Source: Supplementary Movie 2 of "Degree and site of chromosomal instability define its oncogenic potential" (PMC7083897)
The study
The authors built mice carrying Cre-inducible mutant alleles of Mps1, a kinase of the spindle assembly checkpoint, the control system that acts during mitosis. Combining the alleles with each other and with wild type is meant to give a graded series of MPS1 activity, which they use to study chromosome segregation and tumour formation.

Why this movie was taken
It belongs to the cell-culture test of the allelic series. The cells are immortalized mouse embryonic fibroblasts, genotype CiMKi KD/KD;Rosa26-CreERT2 (both copies switch to the kinase-dead D637A version when Cre is activated by 4-hydroxytamoxifen, 4-OHT). They were filmed 56 h after 4-OHT addition. A companion movie shows wild-type control cells. Single greyscale panel: H2B-mNeon, which labels DNA; brightness varies from cell to cell. Widefield microscope, 20x objective, 37 °C. The movie has 201 frames; the methods mention 16 h, probably the length of imaging, but the frame interval is not stated. No clock or scale bar is visible in the first and last frames.

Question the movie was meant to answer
How do these cells go through mitosis, and how are their chromosomes distributed to the daughter cells?

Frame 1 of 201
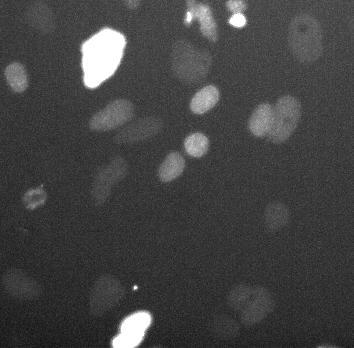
These fibroblasts carry H2B-mNeon in their chromatin, so the movie can follow their DNA from interphase through condensation, alignment, segregation and decondensation. In a normal mitosis, MPS1 works at kinetochores that lack proper microtubule attachment. It phosphorylates KNL1 and helps recruit BUB and MAD proteins, which build an inhibitor of APC/C-CDC20, so cyclin B and securin persist until every chromosome is attached. MPS1 also helps correct faulty attachments. With both alleles switched to kinase-dead, cells should be less able to wait or to correct errors; the test is whether they enter anaphase before their chromosomes are aligned.

Most cells are now in interphase, with smooth, oval, decondensed nuclei. One cell at the left edge has its chromatin in a small, textured ring with a bit projecting from the rim. This is probably a prometaphase rosette or a plate seen down the spindle axis, perhaps with an unaligned chromosome, though a dying nucleus could look similar. Nuclei already differ in size and some look lobed or paired. By 56 h, earlier faulty divisions could have contributed, but overlapping neighbours and the natural variability of immortalized fibroblasts could too. Brightness here reflects reporter expression, and the saturated nuclei cannot be read for DNA content.

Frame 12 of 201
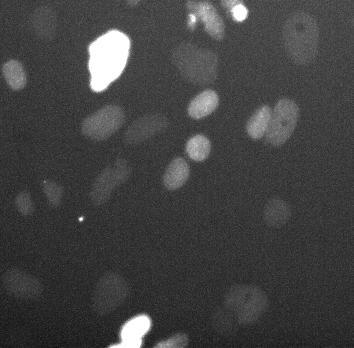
The fibroblast at the left edge completes chromosome segregation, which rules out the dying-nucleus reading: its ring was a prometaphase rosette. The ring closes into a compact plate by frame 3, and by frame 5 two chromatin masses have parted. That implies APC/C-CDC20 activation, loss of securin and cleavage of cohesin by separase within at most four frames, or roughly 20 min if 201 frames span 16 h. Both sets then decondense as daughter nuclei re-form.

Most chromosomes evidently aligned even in this background. However, a small speck remains beside one end of the plate, and the daughter nearer the field centre later has a pointed edge with a faint dot at its tip. Probably a chromosome that never joined the plate was carried to that side and may now sit in a bud or micronucleus. That daughter is larger and also holds about 20% more total H2B signal than its sister. Orientation should not change that total, so the division was probably unequal. Mitotic entry was not filmed, so checkpoint duration cannot be judged here. The other clearly visible nuclei stay in interphase.

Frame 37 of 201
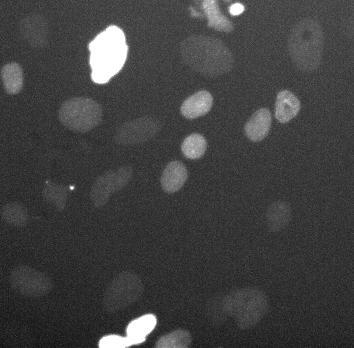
One of the two adjacent fibroblasts right of the field centre is probably entering mitosis, and this time entry is on film. Its large, smooth nucleus contracts slightly by frame 33. By frame 37 it is much smaller, brighter and coarsely textured around a dark centre, as expected when CDK1-cyclin B activates condensin and the cell rounds up. This looks like late prophase or early prometaphase; H2B cannot show whether the envelope has broken down, and early pyknosis is not excluded. If it is mitosis, this cell allows a timed test: MPS1 now matters most, because kinetochores are still unattached. Its neighbour stays in interphase.

The earlier daughters spread and dim as their chromatin decondenses. The inner daughter stays angular, and its faint dot persists at the edge through frame 37, which strengthens the bud or micronucleus reading. The much brighter speck crossing that nucleus moves independently, so it is probably debris, not a missegregated chromosome.

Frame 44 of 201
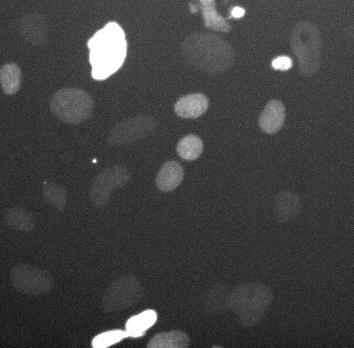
The fibroblast that was entering mitosis is now gathering its chromosomes on the spindle; this ordered sequence argues against pyknosis. Between frames 38 and 39 its chromatin changes from a textured nucleus to an open, knobbly ring, so the envelope has probably just broken down, letting microtubules capture kinetochores. Chromosomes arranged around the forming spindle would leave that hollow centre. The ring tightens by frame 41, has nearly closed by 42, and is a compact, slightly elongated mass by 43 and 44, probably a tilted metaphase plate.

No separate masses are visible, so separase has probably not yet acted. If 201 frames span 16 h, the cell has spent about 25 min since the open ring without clear anaphase, so there is no sign yet of a drastically shortened mitosis. No chromosome lies clearly apart, but saturation could hide small misalignments.

The earlier inner daughter keeps its faint edge dot, while the brighter speck drifts well away, confirming that it is debris.

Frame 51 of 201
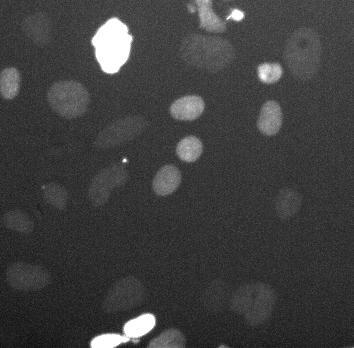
The fibroblast filmed since entry now appears to be leaving mitosis without distributing its chromosomes to two visible daughters. Its compact H2B mass begins to loosen around frames 45 to 46, then broadens and dims into one notched, uneven body by frame 51. That fits falling CDK1 activity, chromatin decondensation and probably envelope re-formation. No paired masses move apart, so my earlier "tilted metaphase plate" may have been a cluster of chromosomes that never fully aligned.

If 201 frames span 16 h, loosening starts roughly 30 min after the open ring. Without a functional checkpoint, APC/C-CDC20 would probably destroy cyclin B and securin on its own schedule, ready or not. This duration alone does not prove a shortened mitosis, however. If segregation failed, the cell would keep its replicated genome in one lobed nucleus. Two sets overlapping along the viewing axis remain possible; a second nucleus emerging later would show that.

The earlier inner daughter keeps its faint edge dot, and the fibroblasts beside the exiting cell stay in interphase.

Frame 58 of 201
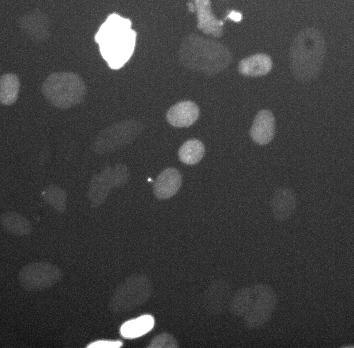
The fibroblast that left mitosis is rebuilding one interphase nucleus, and no second nucleus has emerged beside it. Its chromatin spreads from the small notched body into a broader, dimmer oval, and this oval is still enlarging at frame 58, with about 25% more projected area than at frame 52. This fits chromosomes decondensing inside a new envelope, with nuclear import and cell re-flattening probably driving the expansion. The mottling and dark patches could be re-forming nucleoli or gaps left between incompletely merged chromosome masses.

The continued absence of a separate daughter strengthens the failed-segregation reading: this cell probably slipped out of mitosis with its replicated genome together, so it may now be tetraploid. Its nucleus is still only about as large as its neighbour's, but decondensation is incomplete, so size does not settle ploidy. A binucleate cell with closely overlapping nuclei remains possible.

The earlier inner daughter keeps its faint edge dot, consistent with a lasting micronucleus or bud. No other clearly resolved nucleus enters mitosis.

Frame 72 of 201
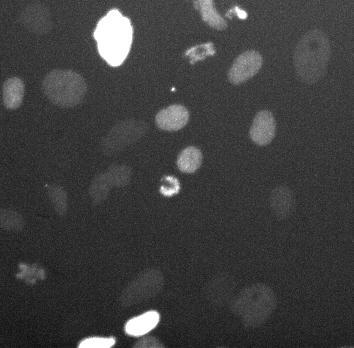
Three more fibroblasts enter mitosis, so these cells still pass the G2/M transition and condense their chromatin. The cell near the lower left shows the most preparation: its nucleus contracts progressively through frame 67, then becomes separate chromosome clumps around a dark gap by frame 70. The large, dim nucleus near the upper centre makes a similar change over the same three frames. The lowest of the three central fibroblasts is still smooth at frame 70 but a bright, broken ring by 72. CDK1-cyclin B has probably just driven envelope breakdown, and spindle microtubules are beginning to gather chromosomes around the hollow.

Chromosomes in the first two cells remain unaligned at frame 72, the upper set forming a frame with projecting corners. That could be ordinary prometaphase, or a multipolar spindle in an already polyploid cell, as its large nucleus hints. No cell has entered anaphase, so premature exit remains untested here.

The earlier exiting cell's single nucleus expands and smooths without a second emerging, which further supports failed segregation.

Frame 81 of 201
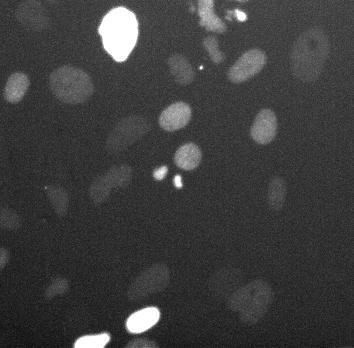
All three mitotic fibroblasts split their chromatin in two, so separase has probably cleaved cohesin in each, yet none is seen to gather its chromosomes into a plate across the division axis first. The upper cell goes from unaligned chromosomes at frame 69 to a hollow frame stretched along the future division axis at 72, perhaps already early anaphase, and two masses at 73. The lower-left cell goes from a loose cluster at 72 to two masses at 73, and the central cell from an open ring at 72 through a rounded clump at 74 to two masses at 75. If 201 frames span 16 h, that is about 15 to 20 min. In the companion wild-type movie, nearly every clear division shows a plate first, and separation comes four to nine frames after condensed chromosomes appear. Missing alignment therefore sets these cells apart more clearly than duration does. This fits APC/C activation without a working checkpoint, though a metaphase shorter than one frame could be missed.

The two-way split weakens the multipolar reading of the upper cell. Faint material between its parting masses may be lagging chromatin.

Daughter nuclei now decondense, several of them lobed. The upper pair re-form unevenly but carry nearly equal H2B signal. One central daughter stays smaller and more compact, suggesting unequal segregation, but asynchronous decondensation could contribute.

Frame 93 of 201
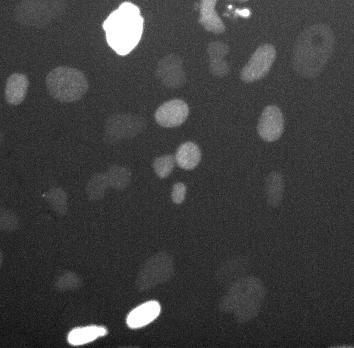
The central fibroblast's daughters finish leaving mitosis, re-forming nuclei of unequal size. Their H2B masses swell and dim, fastest through about frame 87 and more slowly afterward, as expected when CDK1 substrates are dephosphorylated, condensin-driven compaction relaxes and nuclear import expands the new nuclei. Because both are now decondensed, the earlier suggestion that one simply lagged is weaker: the nucleus touching its interphase neighbour stays clearly larger. It covers about 45% more area at frame 84 but holds only about 25% more total H2B signal. Tighter packing of the smaller nucleus thus explains part of the size difference, and unequal chromosome segregation probably explains the rest.

Of the upper dividing cell's probable daughters, one rounds out while the other remains waisted. That lobing could mark chromosomes that reached the pole separately and were enclosed by an incompletely merged envelope, though nuclear crowding is possible. The left-side daughter from the first division still carries its edge dot, consistent with a lasting micronucleus or bud. No clearly resolved nucleus enters mitosis, so this interval shows consequences rather than checkpoint timing.

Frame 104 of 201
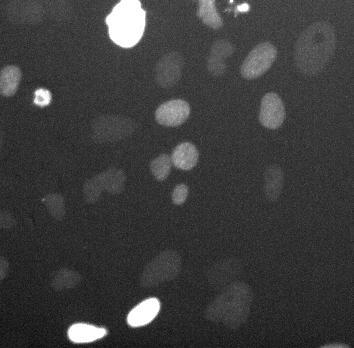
Another fibroblast, near the upper left, enters mitosis, giving a second timed test that starts from a clearly interphase nucleus. Its large, round nucleus shrinks and brightens slightly by frame 97, and by 99 its chromatin is an open ring of beaded clumps. CDK1-cyclin B has therefore probably broken down the envelope within about two frames. The ring then contracts sharply by 102 and only slightly more by 104, as expected when motors and kinetochore microtubules draw chromosomes around the spindle into a prometaphase rosette. The remaining central gap suggests a view close to the spindle axis.

If 201 frames span 16 h, about 25 min have passed since the open ring without visible segregation, so this cell has not yet exited early. In this orientation, however, anaphase could stack both sets along the line of sight, a caution that also applies to the earlier failed-segregation cell.

The unequal central daughters, the waisted upper nucleus and the edge dot all persist, so these abnormalities outlast mitotic exit.

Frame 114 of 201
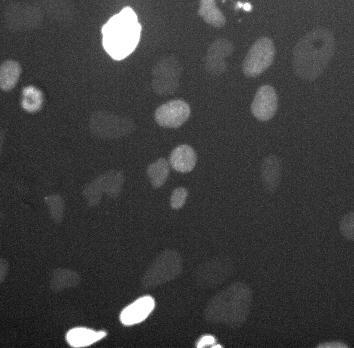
The upper-left fibroblast now appears to leave mitosis without separating its chromosomes into visible daughters. Its rosette opens into a notched C by frames 106 to 107, then swells and dims into a thick ring that keeps its central hole through frame 114. Falling CDK1 activity is probably letting the chromatin decondense and an envelope form around chromosomes still arranged about the spindle, giving a doughnut-shaped nucleus.

If 201 frames span 16 h, loosening begins roughly 35 min after the open ring, close to the earlier exiting cell. APC/C running on an intrinsic schedule could give such similar intervals. However, wild-type cells in the companion movie separate their chromosomes four to nine frames after condensing, so seven or eight frames is not unusually short. What is abnormal is exit without visible separation. Two sets stacked along the spindle axis remain possible; re-flattening should eventually pull such daughters apart.

A strongly H2B-positive cell moves in at the lower edge with compact, clumped chromatin, either mitotic or dying. The unequal central daughters and the edge dot persist.

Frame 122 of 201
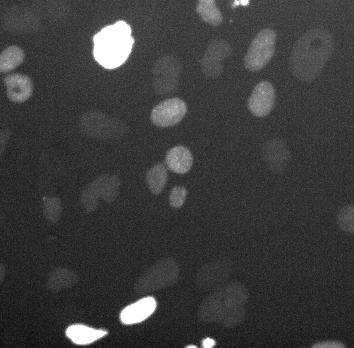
The upper-left fibroblast continues into interphase with one ring-shaped nucleus, which strengthens the failed-segregation reading. Its H2B ring expands and dims steadily, gaining more than a quarter in projected area by about frame 122, as expected when chromatin decondenses and nuclear import swells a newly enclosed nucleus. The hole becomes more distinct, its signal falling from roughly 70% to 40% of the rim's, so the envelope has probably formed around chromosomes still arranged about the former spindle axis. A small shoulder beside the neighbouring nucleus may be chromosomes outside the main ring that were enclosed with it.

If 201 frames span 16 h, loosening began about 75 min ago, yet no sister nucleus has slid out. Stacked daughters are therefore less likely, though the cell may not have fully re-flattened. If all the chromatin stayed together, this would be a second probable tetraploid product.

The H2B-bright cell at the lower edge alternates between one mass and separate blobs without orderly mitotic stages. Dying therefore seems likelier than mitosis, but the cell is only partly in view. The unequal central daughters and the edge dot persist.

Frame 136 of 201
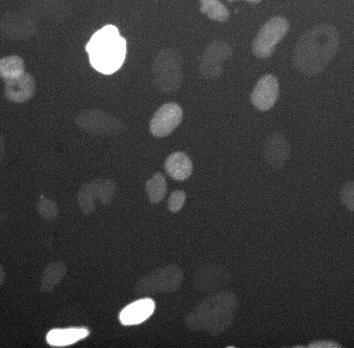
These fibroblasts are now living with the results of earlier divisions: no clearly resolved nucleus condenses its chromatin, so checkpoint timing is not tested here. The upper-left fibroblast keeps a single ring-shaped nucleus that widens only slightly, and its central hole stays as distinct as before, at roughly 40% of the rim's H2B signal. Slow nuclear growth is therefore not closing the hole, which suggests a lasting gap through the nucleus rather than chromatin still spreading. If 201 frames span 16 h, loosening began nearly 2.5 h ago and no sister nucleus has emerged, further weakening the stacked-daughters explanation. The neighbouring nucleus drifts onto the ring's rim, and their summed H2B signal makes the contact zone bright; this is overlap, not evidence of condensation or fusion.

In the left-side daughter from the first division, the main nucleus becomes rounder while the dot now seems to sit just outside its contour. That favours a separate micronucleus over a bud, though a thin connection could be unresolved. The central daughters move slightly but remain unequal, so their size difference has outlasted mitotic exit by hours.

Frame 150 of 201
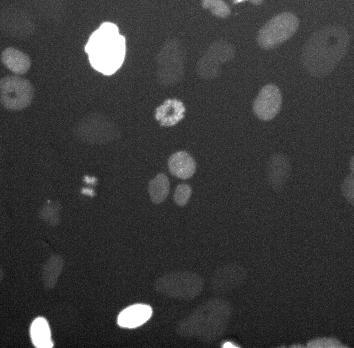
The fibroblast with the deeply indented nucleus completes alignment and starts anaphase, showing that these cells can still build a bipolar spindle and divide their chromatin in two. Its chromatin condenses within the C-shaped nucleus by frame 143, becomes compact clumps by 145, lies in an edge-on metaphase plate from 146 to 149, then parts into two parallel masses at 150. If 201 frames span 16 h, condensed chromosomes took about 30 min to reach anaphase, including 15 to 20 min as a plate. That lies within the range of the wild-type companion movie, so this cell shows no shortened mitosis, although a quickly aligned cell needs little checkpoint delay. No stray chromosome or bridge is resolved, but the dim reporter could hide one, and similar-looking masses do not prove an equal karyotype.

The fibroblast above the central trio enters prometaphase, going from a smooth nucleus at 148 to an open, beaded ring at 150; its exit is another timed test.

The ring-shaped nucleus enlarges, with its hole intact and without releasing a sister, as its neighbour slides off, confirming simple overlap. The probable micronucleus persists.

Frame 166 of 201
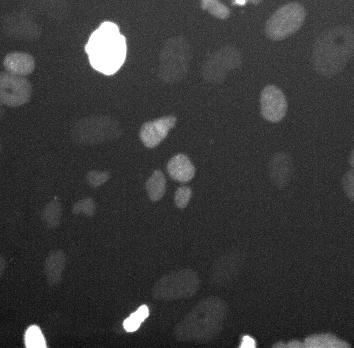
The fibroblast above the central trio leaves mitosis with its chromatin badly partitioned and then rebuilds what looks like one misshapen nucleus. Its prometaphase ring tightens by frame 153 and is a narrow, plate-like mass by 155, yet at 158 there is one large mass with two small beads strung along that same long axis. A normal anaphase would part two sets across the plate, so many chromosomes probably lacked bipolar attachment when APC/C acted, or a furrow squeezed undivided chromatin. The pieces rejoin and dim into a tailed nucleus by 163 to 166, which argues against apoptotic fragmentation. If 201 frames span 16 h, exit came roughly 25 to 40 min after the open ring, close to the two earlier failed divisions.

The left-hand cell's two daughters decondense into lobed nuclei; their masses point toward each other at 153, so a thin bridge is possible. The H2B-bright cell near the lower edge contracts into a compact, then two-lobed mass, probably mitosis, but saturation hides its stage.

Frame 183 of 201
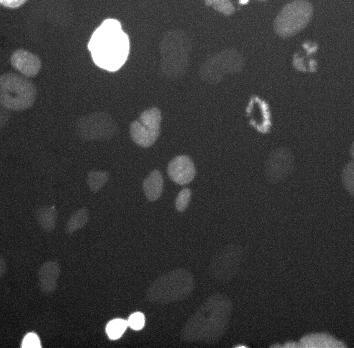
Two more fibroblasts commit to mitosis. The large, dim nucleus near the upper right is smooth at frame 177, coarsely clumped at 180 and four or so separate chromosome groups around a gap at 183. If 201 frames span 16 h, that is under 30 min. The groups could be prometaphase chromosomes clustered around a multipolar spindle, plausible if this large nucleus is polyploid, or an early anaphase begun without alignment. The smaller oval nucleus below it goes from smooth at 180 to an open, beaded ring at 183, so its envelope has probably just broken down.

The badly partitioned cell's tail broadens by 175, then a cleft sharpens between two lobes. My "one misshapen nucleus" may therefore be two unequal nuclei pressed together, or one deeply folded nucleus.

The H2B-bright cell's lobes part into two unequal, touching masses, one about 1.4 times the other in area, and both swell by roughly 40% over the next 75 min. Decondensing daughter nuclei would do this and apoptotic fragments should not, so an unequal division is now likelier, perhaps with a bridge where the masses touch. The ring-shaped nucleus keeps its hole.

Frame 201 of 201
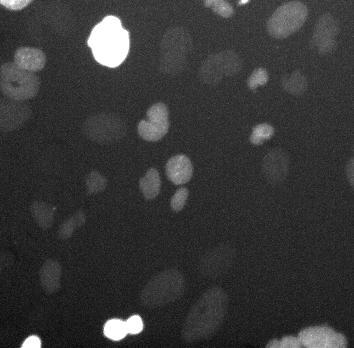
Both mitotic fibroblasts leave mitosis fast and untidily, consistent with APC/C acting under little checkpoint restraint. The smaller cell goes from an open ring at frames 182 to 183 through parallel strands at 184 and a hollow strip at 185, then parts along that strip's long axis into two masses at 186, about 20 min if 201 frames span 16 h. No plate across the division axis appears, so its chromosomes were probably pulled poleward before aligning. Chromatin trailing between the masses probably marks lagging chromosomes or a bridge. Its daughters decondense into bent, lobed nuclei, one with about a third more H2B signal.

The larger cell's clusters part into three unequal masses by 185, supporting a multipolar or badly attached spindle. The smallest then apparently joins the upper mass by 192, leaving two nuclei with roughly a 2:1 share of H2B signal; aneuploidy is likely, although H2B cannot count chromosomes.

The H2B-bright cell's unequal masses persist without fragmenting, as daughter nuclei would. In the badly partitioned cell, the cleft opens while chromatin stays continuous on one side, so one deeply folded nucleus now seems likelier than two. The ring nucleus and probable micronucleus persist to the end. These mutant cells keep cycling and often divide in two, but inaccurately, whereas wild-type cells in the companion movie nearly always align a plate first.

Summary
MPS1 normally signals from poorly attached kinetochores, restraining APC/C-CDC20 until chromosomes align and promoting correction of attachment errors. H2B-mNeon shows these *KD/KD*-genotype fibroblasts still condensing chromatin, assembling spindles and exiting mitosis, at least ten times. Times assume 16 h, about 5 min per frame.

The first cell segregated within about 20 min, leaving a probable micronucleus for the remaining 15 h. Three cells divided at frames 70–81 (5.2–6.4 h), none with a visible plate across the division axis and one into clearly unequal nuclei. Two others, at frames 39–58 (3–4.6 h) and 99–122 (7.8–9.7 h), rebuilt a single nucleus, the latter ring-shaped. An indented nucleus divided apparently cleanly at frames 143–150 (11.3–11.9 h), after a plate lasting 15–20 min. A third cell, at frames 150–166 (11.9–13.2 h), partitioned its chromatin badly and ended with a folded nucleus. A strongly H2B-positive cell probably divided unequally from frame 165 (13 h). At frames 183–192 (14.5–15.2 h), one cell showed trailing chromatin and another split three ways, then two.

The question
The movie answers mostly. The cells enter mitosis normally, then often exit without aligning, and most visible outcomes are inaccurate. Total H2B signal in daughters differs by about 20–25% in the first and central divisions, a third in one late division and about twofold in the other. The upper cell at frame 73 and the indented cell split theirs nearly equally. Three cells probably failed segregation (39–58, 99–136, 155–201).

The companion wild-type movie gives the comparison. Nine of ten clear divisions there show an edge-on plate first, and chromosomes separate four to nine frames after condensing. One wild-type cell whose chromosomes did not stay aligned waited nearly 20 frames. The mutants take three to eight frames, overlapping the normal range, but five separate with no visible plate and none waits. Daughters decondense at a similar pace per frame in both movies, so the frame intervals are probably equal. What is lost is thus the wait for alignment, rather than a consistently shorter mitosis. In human cells, the MPS1 inhibitor reversine accelerates cyclin B1 degradation and raises the polyploid fraction [PMC6289045]. Premature exit is most convincing at frames 182–186, filmed without a plate. H2B cannot count chromosomes or report checkpoint signalling.

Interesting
First, some cells rebuild one nucleus instead of separating chromatids. Checkpoint loss alone should still permit anaphase, so attachments, spindle geometry or cytokinesis may also fail. The first such nucleus is conspicuously large by frame 201, fitting tetraploidy. Confidence is moderate; a tubulin and membrane reporter, 3D imaging and chromosome counts would test this.

Second, the upper-left cell's ring-shaped nucleus keeps its hole for over 7 h (frames 114–201), while the nucleus roughly doubles in area. Persistence is clear, its origin less so: the envelope probably formed around chromosomes encircling a spindle pole or axis. In human RPE-1 cells, whole-genome doubling by mitotic slippage gives softer nuclei that microtubules deform [PMC13672370]. Lamin and centrosome markers with confocal stacks could show whether microtubules occupied the hole.

Third, outcomes vary among cells of one genotype, and an already indented nucleus still enters mitosis and divides (frames 143–150). Chance attachment, prior ploidy or incomplete recombination could explain the variation; I am confident of the variation, not its cause. Tracking lineages from 4-OHT addition, then genotyping and sequencing single daughters, would separate these.

